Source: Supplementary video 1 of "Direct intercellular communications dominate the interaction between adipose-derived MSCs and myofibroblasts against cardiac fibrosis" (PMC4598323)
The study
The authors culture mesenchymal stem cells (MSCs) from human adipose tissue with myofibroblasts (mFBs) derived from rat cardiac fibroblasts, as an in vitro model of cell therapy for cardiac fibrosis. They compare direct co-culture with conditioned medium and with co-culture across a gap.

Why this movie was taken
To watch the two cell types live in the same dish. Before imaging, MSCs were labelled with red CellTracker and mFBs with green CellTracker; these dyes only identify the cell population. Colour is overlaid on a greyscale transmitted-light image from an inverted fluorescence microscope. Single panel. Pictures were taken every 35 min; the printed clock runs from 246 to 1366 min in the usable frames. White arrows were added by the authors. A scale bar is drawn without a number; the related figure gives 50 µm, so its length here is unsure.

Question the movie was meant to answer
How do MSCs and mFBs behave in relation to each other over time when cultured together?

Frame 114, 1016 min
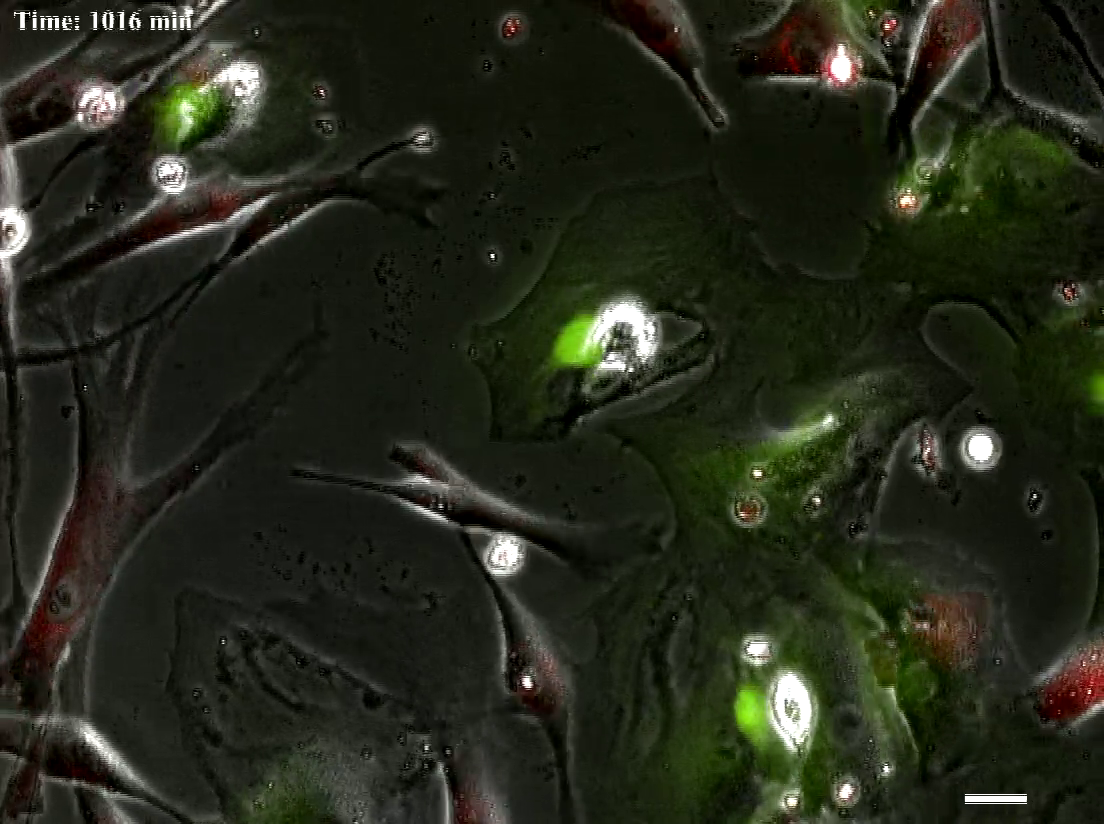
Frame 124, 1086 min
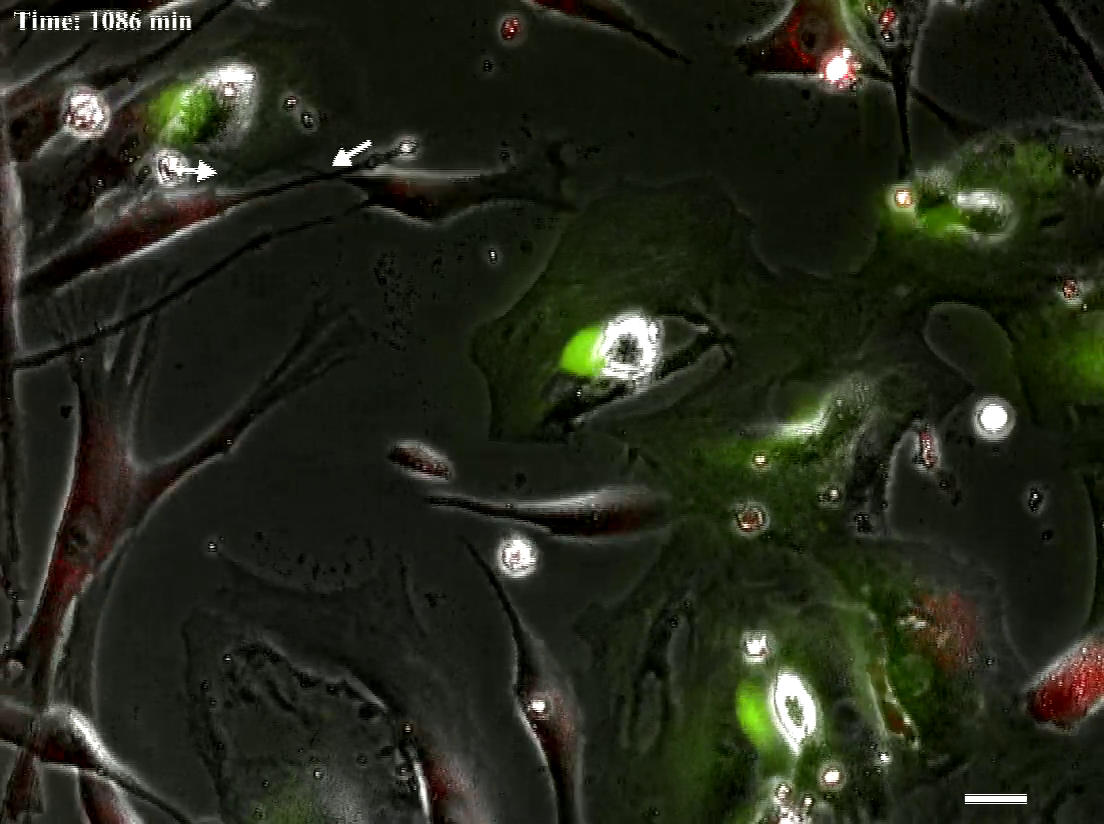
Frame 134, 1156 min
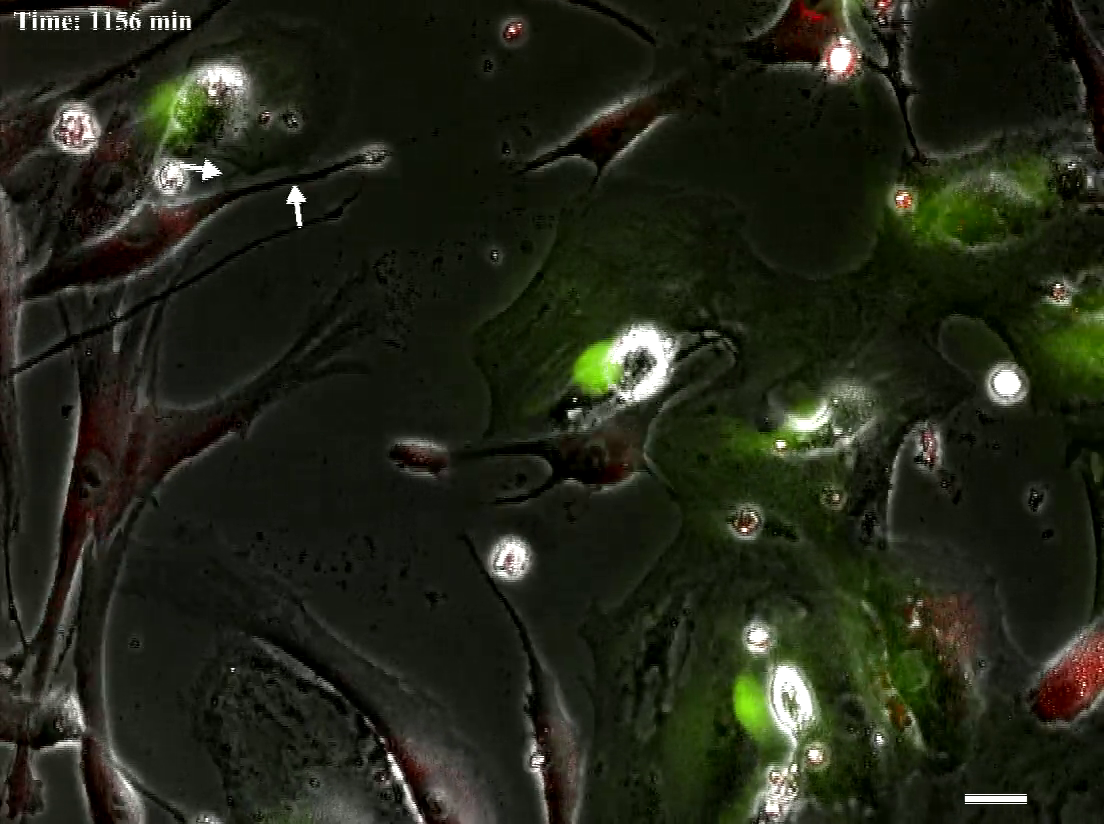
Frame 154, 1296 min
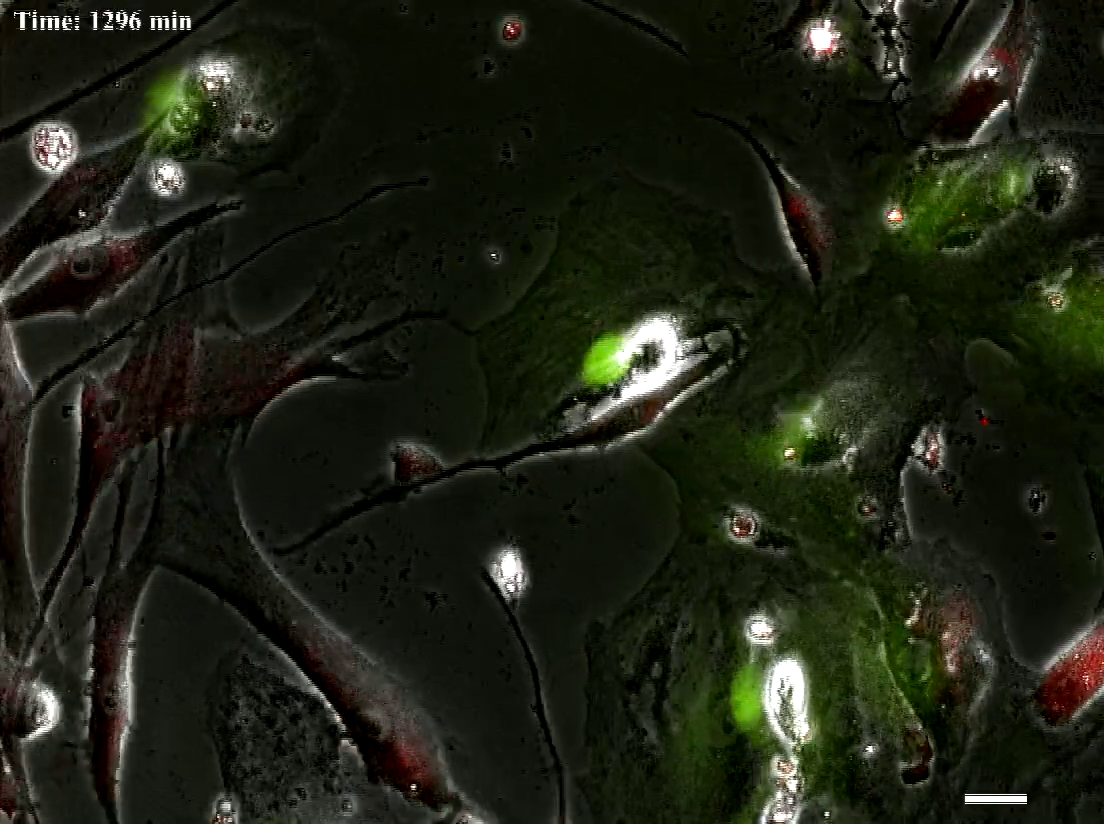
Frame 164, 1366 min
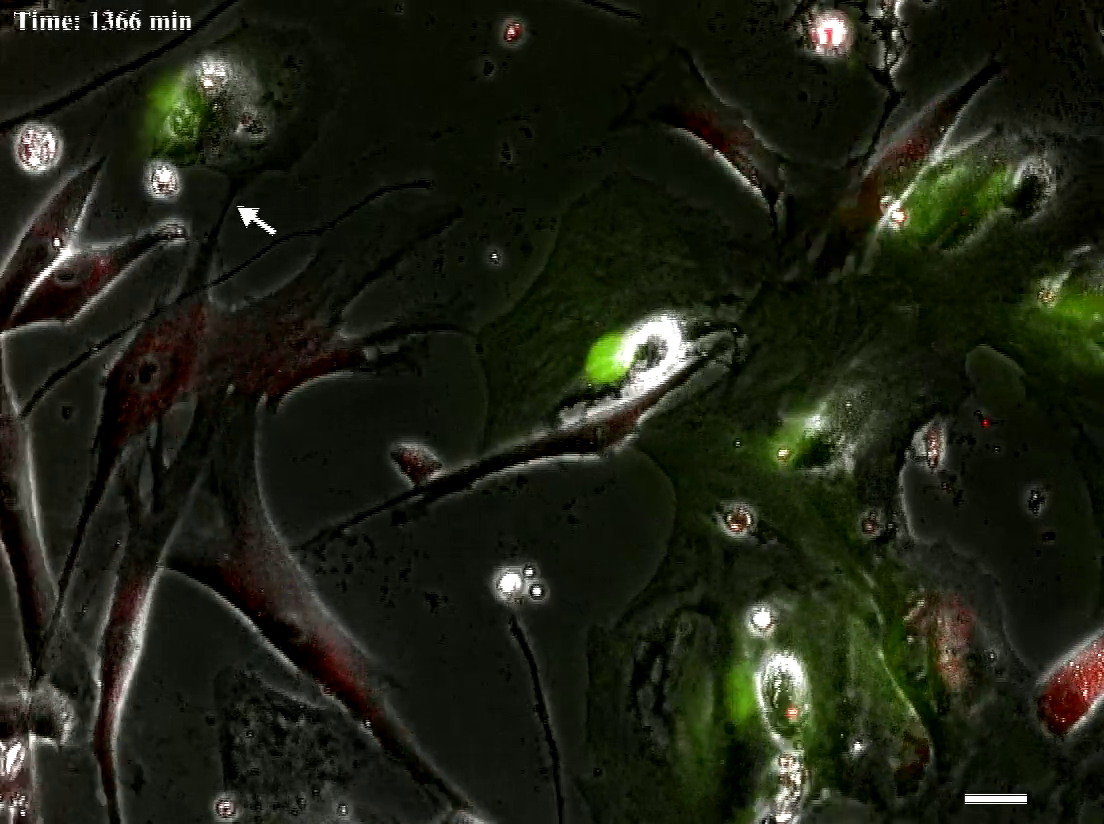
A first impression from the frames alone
A long-attached MSC loses and scatters its tracker while small tracker-bearing fragments appear over the adjacent mFB. Frames: this MSC is compact and strongly labelled for hours. Its signal looks more diffuse by about 911-981 min and is weaker and mottled by 1016 min, and small labelled points then lie over the mFB beside it. An earlier measurement in the notes gave about a 30% drop, with no drop in a neighbouring MSC. Inference: flattening, MSC death with debris uptake, fusion, or vesicle or cytoplasm transfer. It is the clearest candidate here for material passing between the cell types, but overlap in projection is not transfer.

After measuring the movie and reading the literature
A stem cell may shed a large piece
In one cell pair, a dye-labelled stem cell that had lain against a scar-forming heart cell for about sixteen hours abruptly lost about a fifth of its dye as a separate dyed body appeared over its neighbour, but the images cannot show whether that body was cut free or taken in.

What is missing comes first. This is one event in one cell pair. No z-sections, membrane marker, death reporter or faster frames exist, so separation, uptake and mechanism cannot be tested here.

The event itself is real. The second movie is the same field without the transmitted-light layer, which lets the dye be measured directly but is not an independent repeat. The MSC lies against this myofibroblast from the start. Between 981 and 1016 min its red signal drops by 21-24% and its 95th percentile by 34%, while area grows 8%. In the same interval a separate red patch of about 155 µm2 appears over the myofibroblast. It stretches along the cell edge, splits, moves about 40 µm and fades over some five hours. Transmitted light shows a dark, rimmed shape at the same place.

Lamp change or bleaching does not fit: a neighbouring MSC rose at that step, and among 241 steps in other red objects only one, at the image edge, fell more. MSC plus patch kept 97% of the earlier mean at 1016 min, or 93% of the preceding frame, and averaged 92% through 1156 min. That favours redistribution over sudden lysis, with real loss later.

The best reading is that a large bounded piece of the MSC separated (about 55%). The averaged profile between the two falls near background at 1016 and 1051 min. Against this, the patch went on gaining and the MSC went on losing after the step, and a second gap measure did not reach background, though the moving patch contaminates it. A process still joined by a thin neck is therefore a serious rival (about 25%). Full fusion is unlikely: the green signal in the MSC stayed low, and diffuse red in the myofibroblast changed by only about one count beyond another myofibroblast. The MSC later extended and withdrew a red process, so it probably survived, but this was not tested. Whether the body is inside, above or beneath the myofibroblast is unknown; 'transfer into' is inference.

The source paper does not report this in what I read. It shows contacts, and EM tubes it calls potential tunnels; its time-lapse figure uses early, cropped images. The nearest paper opened shows MSC mitochondria passing to cardiomyocytes by partial fusion or nanotubes; others show membrane and cytoplasm exchange. What remains new is the size and unmixed state of one candidate piece at a myofibroblast: a new case of a known kind, seen once.

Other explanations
1. MSC process passing under or over the mFB, still joined by a thin neck: about 25%. For: MSCs here extend processes, the patch lengthens along the cell border, patch gain and MSC loss continue after the step, and one gap measure does not reach background. Against: the averaged profile falls near baseline and the gap widens by 1051; the patch moves away, splits and fades.
2. Debris or a dim MSC fragment from elsewhere: about 8%. For: debris drifts in this field. Against: that debris is small, round and bright; the MSC loses a matching amount.
3. MSC damage or death with debris uptake: about 7%. For: mottled remnant, 17% later loss of total, no death reporter. Against: little loss at the step; a process extends later.
4. Full fusion or open channel: about 3%. Against: green in the MSC 2.8 to 3.4 at the step and 2.6-4.7 after, lower than the 8.2 seen at 561-596 before it; mFB diffuse red within about 1 count.
5. Flattening or defocus alone: about 1%. Integrated body signal falls by a fifth with area +8%, and a separate patch appears.
6. Bleaching, lamp or display: about 1%. Neighbour rises at the step.

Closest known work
Nearest opened: PMC3572044 (passages): rat MSC-cardiomyocyte pairs on biochips, full fusion, partial fusion with mitochondria passing at the contact, nanotubes, time-lapse. Same: direct contact, material passing, seen live. Differs: cargo is mitochondria through an opening or tube, recipient is a cardiomyocyte. Left as new: one candidate event with a single body of about 150-185 µm2 carrying about a sixth of the MSC's dye, at a cardiac myofibroblast, without clear mixing.
PMC4175751 (passages): MSC and HL-1 cardiac cells, much membrane exchange; about 9% of MSC gained CMFDA, none detected from MSC to HL-1. Flow cytometry, no single event.
PMC3305345 (passages): MSC and nucleus pulposus cells, membrane exchange, minor fusion, microvesicles.
PMC6837525 (passages): fibroblast contents passed to cancer cells by filopodium-sized projections.
PMC4942965 (abstract passages): MSC donation of cytoplasm and mitochondria to epithelium.
Search results only, not opened: PMC6695441 (21 of 21 normal tissue lines phagocytose), PMC7956485 (trogocytosis between non-immune cells), PMC4498233 (MSC-cardiomyocyte fusion).
Eight searches of titles and abstracts gave no live record of such a large piece at a myofibroblast; that is weak evidence of absence.

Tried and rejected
Overlay unmixing on the main movie: right step, noisy totals. Raw rectangle sum: 37,549 to 35,474 at the step, too noisy from compression background. Local-background mask used instead. Column-minimum bridge test: inconclusive, contaminated by the moving patch. Dye mixing as a fusion test: no clear mixing, about 1 count of diffuse red not excluded. Top-right mFB as a second event: small round debris and overlap only. Earlier history: MSC already against or over the mFB at the start. Dark holes in the mFB's green signal at 806-981 min as a receiving vacuole: not shown; no red seen in them, and they fill in about when the patch appears.

